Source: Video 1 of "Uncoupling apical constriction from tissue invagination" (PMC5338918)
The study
The authors examine how the embryonic salivary gland, which starts as a flat sheet of polarized epithelial cells on the embryo surface, moves inward to form a tube. They ask how narrowing of the cells' apical (outer-facing) surfaces is controlled and what it contributes.

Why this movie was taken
To follow non-muscle myosin II over time in living, otherwise wild-type gland cells during invagination. The embryo carries sqh-GFP, a functional GFP-tagged myosin regulatory light chain; brighter grey-white signal means more myosin. Myosin can lie at cell junctions or in the middle of the apical surface (apicomedial). Embryos were mounted ventral side up and imaged by spinning-disk confocal. A single confocal section is shown, so signal may also change if tissue moves through the focal plane. Left panel: a field of gland cells; right panel: one gland cell from it. Frames are 5 s apart; the printed clock runs from 0 to 6 min 40 s. Scale bar 5 µm.

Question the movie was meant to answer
How does myosin signal within individual gland cells behave over several minutes, how do neighbouring cells compare, and do cell outlines change with it?

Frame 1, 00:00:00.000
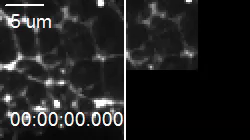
The gland placode is a single sheet of epithelial cells joined near their apical surfaces by adherens junctions, which tie each cell's actin cortex to its neighbours'. Myosin II pulls on that actin from two places: along the junctions, where it tenses cell borders, and in a web across the apicomedial surface, where it can draw the borders inward. In this and other invaginating epithelia, activation of myosin by Rho–Rok signalling, through phosphorylation of the light chain tagged here, drives apical narrowing. In many of them the medial pool assembles and disperses in pulses lasting a minute or two. The movie tests whether these gland cells pulse, whether neighbours do so together, and whether outlines shrink with it.

At the start, most sqh-GFP sits at cell borders, and unevenly: myosin is concentrated at several vertices and short border segments, while other borders carry only a thin trace. Most apical centres are nearly empty, and the singled-out cell has just a faint medial haze inside its patchy outline, so it is probably between medial assemblies. Dense foci crowd among the smaller-looking profiles on one side of the field; these may be more constricted cells, though a tilted surface crossing the single section could look similar. One frame cannot show whether any cell is contracting.

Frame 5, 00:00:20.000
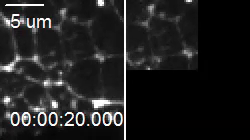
Myosin is being remodelled fastest on the free apical surface, while the junctional pool largely holds. In the large cell below the singled-out one, a short myosin strand lying just inside its lower border fades over the first 10 s and is gone by 15 s, leaving that apical centre almost empty. The cell's outline does not visibly relax or shrink as this happens. The strand was probably a small remnant of a medial assembly coming apart as its light chains were dephosphorylated and its filaments dispersed, though slipping out of the single section could also remove it.

The singled-out cell differs: its medial haze resolves into faint specks and short curved strands by 20 s, possibly the start of a new assembly, but still close to background. If so, neighbours are not in step. The strongest vertex and border foci persist throughout, consistent with more stably anchored junctional actomyosin. No clear apical narrowing has occurred yet.

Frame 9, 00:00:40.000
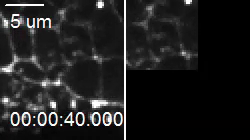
The singled-out cell is now building an apicomedial myosin network, which supports the earlier hint of a new assembly. Its faint specks gather into two short patches, one mid-apical and one nearer the lower border. The lower patch becomes distinct from about 30 s, and both persist to 40 s. Such growth over tens of seconds fits local Rho–Rok activation driving filament assembly on cortical actin, though Rok is not imaged here.

Neighbours remain out of step. The large cell below stays empty medially, while the cell beside the singled-out one loses part of its short strand. Among the smaller profiles, one gains a diffuse medial haze from 30 s and another a compact patch by 35–40 s. Because gains and losses occur side by side, a uniform focus shift is an unlikely cause, though local tilt could contribute.

The main vertex foci hold, but a bead on the singled-out cell's upper border gives way to a smoother strand. Its outline has not clearly narrowed; the new network is probably still too weak, or not yet coupled well enough to junctions, to draw them in.

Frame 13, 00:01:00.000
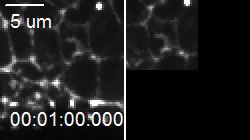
The singled-out cell's apicomedial myosin is coalescing into one connected network, so the two patches were probably parts of a single assembly. From 45 to 50 s the mid-apical patch lengthens into a strand. By 55 s it bends down to meet the lower patch, and by 60 s the two form a brighter hook while the strand's end near the opposite border fades. Contracting actomyosin could gather filaments this way, but new assembly along the bridge probably contributes too.

The cell starts to narrow as the hook forms. The border nearest the hook moves inward faster than the opposite border drifts the same way, so the mid-apical width falls from about 4.0 to 3.75 µm, while the cell beside keeps its width. The change is small, but it is what a web now coupled to that border would produce.

Among the smaller profiles, one medial patch condenses into a bright focus over the same 20 s and another becomes more compact, whereas the large cell below stays empty and the cell beside loses a faint speck. Medial assembly therefore remains cell-specific. Junctional myosin is also remodelling: between two strong border foci, the connecting bar thins and one focus dims.

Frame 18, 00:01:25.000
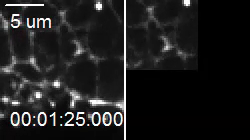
The singled-out cell's apicomedial network reaches its strongest, most compact state and seems to be connecting with the cell's edges, as expected if contraction is gathering its filaments. From 60 to 85 s the free end of the hook draws back toward the lower patch, turning the curved strand into a shorter, brighter body. A faint bridge links this body to the nearby lower border from about 70 s. From 75 s a thin oblique strand extends inward from the upper vertex, while the upper and adjacent side borders dim. That strand could be new medial actomyosin anchored at the vertex, or the upper border bending inward.

The outline moves with the web: the cell's width falls from about 3.75 to 3.4–3.5 µm, the lower vertices approach by about 0.2 µm, and the upper border sags inward by a similar distance. The timing fits medial pulling, although no tension was measured and neighbours could also push.

Loss of border signal as medial signal strengthens may reflect redistribution or separate turnover, though local tilt could dim the borders too. Neighbours still differ: among the smaller profiles, one medial focus stays bright while the haze beside it fades and a nearby focus shrinks, and the large cell below remains medially empty.

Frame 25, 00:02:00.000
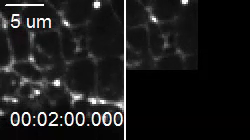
The singled-out cell's apicomedial myosin assembly is coming apart, so this looks like one pulse: it built from about 20–30 s, stayed strong until about 95 s, then began to disperse. The compact body dims from about 100 s, and by 120 s a thinner branched remnant is left, at roughly half its peak brightness. Light-chain dephosphorylation and filament disassembly probably drive this; uniform bleaching or defocus is unlikely, because myosin strengthens elsewhere around the same cell.

The outline follows with little delay. The cell is narrowest at about 100 s, near 3.4 µm across with its upper border furthest inward; by 120 s it has begun to widen and that border has moved back about 0.3 µm. The pulse therefore narrowed the cell, but the gain is already relaxing rather than being ratcheted.

The oblique strand at the upper vertex condenses into a bright focus from about 110 s, while the upper and side borders become clearer. The focus meets the upper border, favouring a junctional pool over a medial cable.

The cell beside gains an oblique medial strand, reinforcing asynchrony. Meanwhile the outermost of the smaller profiles fade from the section along its dark edge, faster than general bleaching. They are probably cells tilting or sinking toward the invagination, though focus drift could contribute.

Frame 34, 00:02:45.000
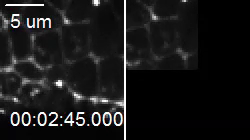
The singled-out cell finishes its pulse and returns to a mostly junctional myosin state. The branched remnant is still a strand at 135 s, dims by 140 s and leaves only haze and weak specks from about 150 s. Falling Rho–Rok activity with continued dephosphorylation would explain this. As the web fades the apical surface re-expands: the sagging upper border straightens and moves outward by about a third of a micron, the mid-apical width creeps back to about 3.6 µm, and the cell's area returns to roughly its value at 35–60 s. The vertex focus dims while signal extends along the upper border. Loss of medial pull or rising junctional tension could each do this; either way, little of the first pulse's narrowing is retained.

The cell beside it loses much of its oblique strand, and a medial focus among the smaller profiles weakens. The cell beyond the large empty one instead makes a brief assembly near its lower border: a weak patch compacts to a speck that is brightest at about 150 s and is fading by 165 s. Medial losses now overlap in several cells, but that alone does not show coordination.

The strip of smaller profiles at the dark edge of the field keeps fading, leaving a dark area beneath the strongest border focus. Continued inward movement of these cells would do this, but a focus shift cannot be excluded from one section.

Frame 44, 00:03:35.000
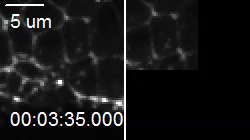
Medial myosin activity has now moved to a different cell. The large cell below the singled-out one, apically empty since its early strand dispersed, begins assembling its own apicomedial pool. A faint patch appears near its centre at about 190 s and is clearer by 205 s, and a weaker speck nearer its lower border persists; both remain at 215 s. Local Rho–Rok activation is a likely cause, but the patches are still weak and the outline does not clearly narrow.

The singled-out cell stays between pulses, with only shifting specks. Its upper border moves slightly outward relative to its lower vertices, consistent with relaxation or neighbours' pull. Its junctional pool is still being remodelled: the upper-border bar resolves into a focus at the far vertex while the original vertex dims, and the opposite lower vertex strengthens.

The cell beside it loses the rest of its medial strand, and the cell beyond the large one loses its speck. These simultaneous gains and losses again favour cell-specific cycles, though the faintest could reflect focus.

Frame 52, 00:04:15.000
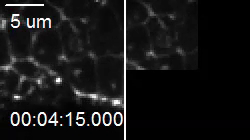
The singled-out cell has begun a second apicomedial assembly about three and a half minutes after its first, so its medial myosin is recurrent. A faint oblique strand appears inside the upper vertex at about 235–240 s and is distinct by 250 s. By 255 s it reaches toward a diffuse medial web. The upper border's far focus stays in place, so this strand is more likely vertex-anchored medial actomyosin than a bent border. Renewed local Rho–Rok activity probably drives it.

The large cell below is further along: its central patch broadens by 230 s, joins the lower speck by 235 s, then compacts into a wedge by 250–255 s, as expected if contraction gathers filaments. The cell beyond it regains a speck near its lower border from about 240 s. Activity now overlaps but is staggered, so neighbours are not locked in step.

Neither active cell clearly narrows. The singled-out cell's lower vertices even separate by about a quarter of a micron, so medial tension is probably still weak or balanced by neighbours' pull.

Junctional myosin is reorganizing at the same time. Between the cell beside and the smaller profiles, separate beads fill in to make an almost continuous line running to the strongest border focus. Recruitment of myosin to this junction, or the junction rising into the section, could each do that.

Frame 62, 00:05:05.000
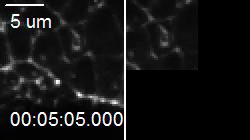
The singled-out cell drives its second apicomedial pulse to a strong, compact state, and its outline narrows with it. The vertex strand brightens from about 265 s as the diffuse web resolves into a small ring joined to it; by 295–305 s the ring is tighter and brightest at its lower edge, as expected if contraction gathers filaments. Meanwhile the upper border moves inward by about 0.4 µm, the lower vertices approach by about half a micron, and the apical area falls by roughly a fifth. The cell also narrowed during its first pulse, so contraction now accompanies both, which supports medial pulling without proving it. Myosin at one lower vertex also spreads along the border, so part of the vertex shift could be redistribution. By 305 s the strand has separated from the upper vertex, perhaps by weakening its anchorage.

Neighbours are in the opposite phase: the large cell's medial wedge shrinks and fades from about 280 s, and the cell beyond loses most of its speck. Among the smaller profiles a bright bar fades while weak specks appear, yet the strongest border focus holds, arguing against general defocus.

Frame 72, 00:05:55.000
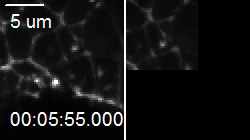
The singled-out cell condenses its second apicomedial network into a focus rather than simply losing it. The ring and strand hold until about 335 s, then gather, and by 355 s a small bright focus remains with a thin strand above it. Allowing for the field's gradual bleaching, total medial signal falls only by about a fifth while the focus itself does not weaken. Gathering fits contraction, while the loss of surrounding web fits filament disassembly as Rho–Rok activity falls. A faint link to the upper vertex is visible again from about 340 s, so the earlier detachment was probably temporary or incomplete. Unlike after the first pulse, the outline does not relax: the mid-apical width slips from about 3.2 to 2.8 µm and the lower vertices draw slightly closer still.

The cell beyond the large one starts a new pulse as this condensation proceeds. A medial patch appears near their shared border at about 340 s and strengthens by 355 s, while its lower speck spreads. The large cell itself stays nearly empty.

Junctional pools diverge too: the strongest border focus among the smaller profiles brightens while beads along the long lower border weaken, suggesting local turnover, though tilt could contribute.

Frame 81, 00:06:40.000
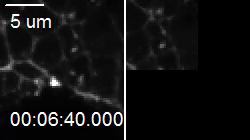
The large cell below the singled-out one starts another medial assembly, so its activity is recurrent too. A faint strand rises from the long lower border at about 370 s, is distinct by 380 s and peaks near 390 s. By 400 s its link to the border has weakened, leaving a short medial bar. The bead at its base fades meanwhile, so junctional myosin may have been drawn inward, though new Rho–Rok-driven assembly fits equally well.

The singled-out cell's second pulse decays slowly: its focus dims but survives, still linked by a beaded strand toward the upper border. Its lower vertices lose myosin yet stay close, and its mid-apical width stays at about 2.7–2.9 µm, so the narrowing of the second pulse is held for these 45 s. A surviving medial focus could resist re-expansion, but this is a guess. Across that upper border, the next cell gains a focus from about 385 s, while the cell beyond the large one loses its medial patch.

Among the smaller profiles, the strongest border focus grows into a wedge as medial signal weakens. Clearer thin outlines suggest some focus shift, but pulsing remains cell-specific. The singled-out cell ends narrower than it began, by about 1.4 µm across its middle, whereas the cell beside has hardly changed width.

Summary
The gland cells carry two actomyosin pools: a patchy junctional one that tenses shared borders, and a medial one that repeatedly assembles and disperses across the apical surface. In the singled-out cell, medial myosin built from about 20–30 s, formed a connected hook at 60 s, peaked as a compact body at 75–85 s and dispersed to haze by about 150–165 s. A second assembly began at about 235 s, was compact at 295–305 s, condensed to a focus by 355 s and survived on a beaded strand at 400 s. The large cell below assembled medial myosin at about 190–280 s and again from 370 s. Local Rho–Rok activation and light-chain dephosphorylation probably drive these cycles. Neither was imaged here, although the study's companion movie shows Rok-GFP in large foci in gland cells. The singled-out cell narrowed during both pulses: its mid-apical width fell from about 4.0 to 3.4 µm between 40 and 100 s, partly recovered, then fell to about 2.8 µm by 350 s and stayed there. Meanwhile smaller profiles at the dark edge of the field left the section, mostly between 80 and 160 s. Overall signal falls by nearly half through the movie, probably from bleaching.

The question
Medial myosin clearly rises and falls within single cells and recurs: the singled-out cell is strong at 75–85 s, weak at 165 s, reassembling at 255 s and focal at 400 s. Elsewhere in this tissue, medial myosin cycles average about 120–180 s and constriction is often stepwise (PMC4064686). The roughly 210 s between starts here is one interval, in one cell. Neighbours are out of step: at 60 s the large cell is medially empty while the singled-out cell is active, although activity sometimes overlaps, as at 255 s. Outlines do change with the signal. During each pulse the upper border moves inward by up to about half a micron and the lower vertices approach. The first contraction largely relaxed, with area back near its starting value by 165–205 s; the second cut area by roughly a quarter and was held to 400 s. The cell beside kept its width, so general drift does not explain this. With few cells, two cycles, no junction marker and one section, neither regular periodicity nor cause is established.

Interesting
1. The first pulse's narrowing relaxed, the second's did not. A medial focus and strand outlasted the second pulse, whereas the first web dispersed, so persistent medial myosin may act as the ratchet. Low confidence from one cell. Image sqh-GFP with E-cadherin in many cells and relate residual medial myosin to re-expansion; medial strands that reach a vertex (240–305 s) could be laser-cut to measure recoil.

2. The smaller profiles fade from the section while a strong focus at their edge roughly doubles and grows into a wedge after about 340 s. These cells may be moving inward at the invagination, with myosin concentrating at the margin. Moderately sure of the loss, unsure of the cause, because tilt or focus drift could do the same. Z-stacks with a membrane marker would decide.

3. Junctional myosin reorganizes in opposite ways: beads beside the smaller profiles fill into a continuous line to the strongest focus at 200–260 s, while the long lower border goes from a few bright beads (165–255 s) to a smoother, dimmer line at 400 s. This could reflect changing tension, exchange with medial pools or focus shift. Low confidence. Photobleaching of junctional myosin would test exchange, and border ablation would test tension.

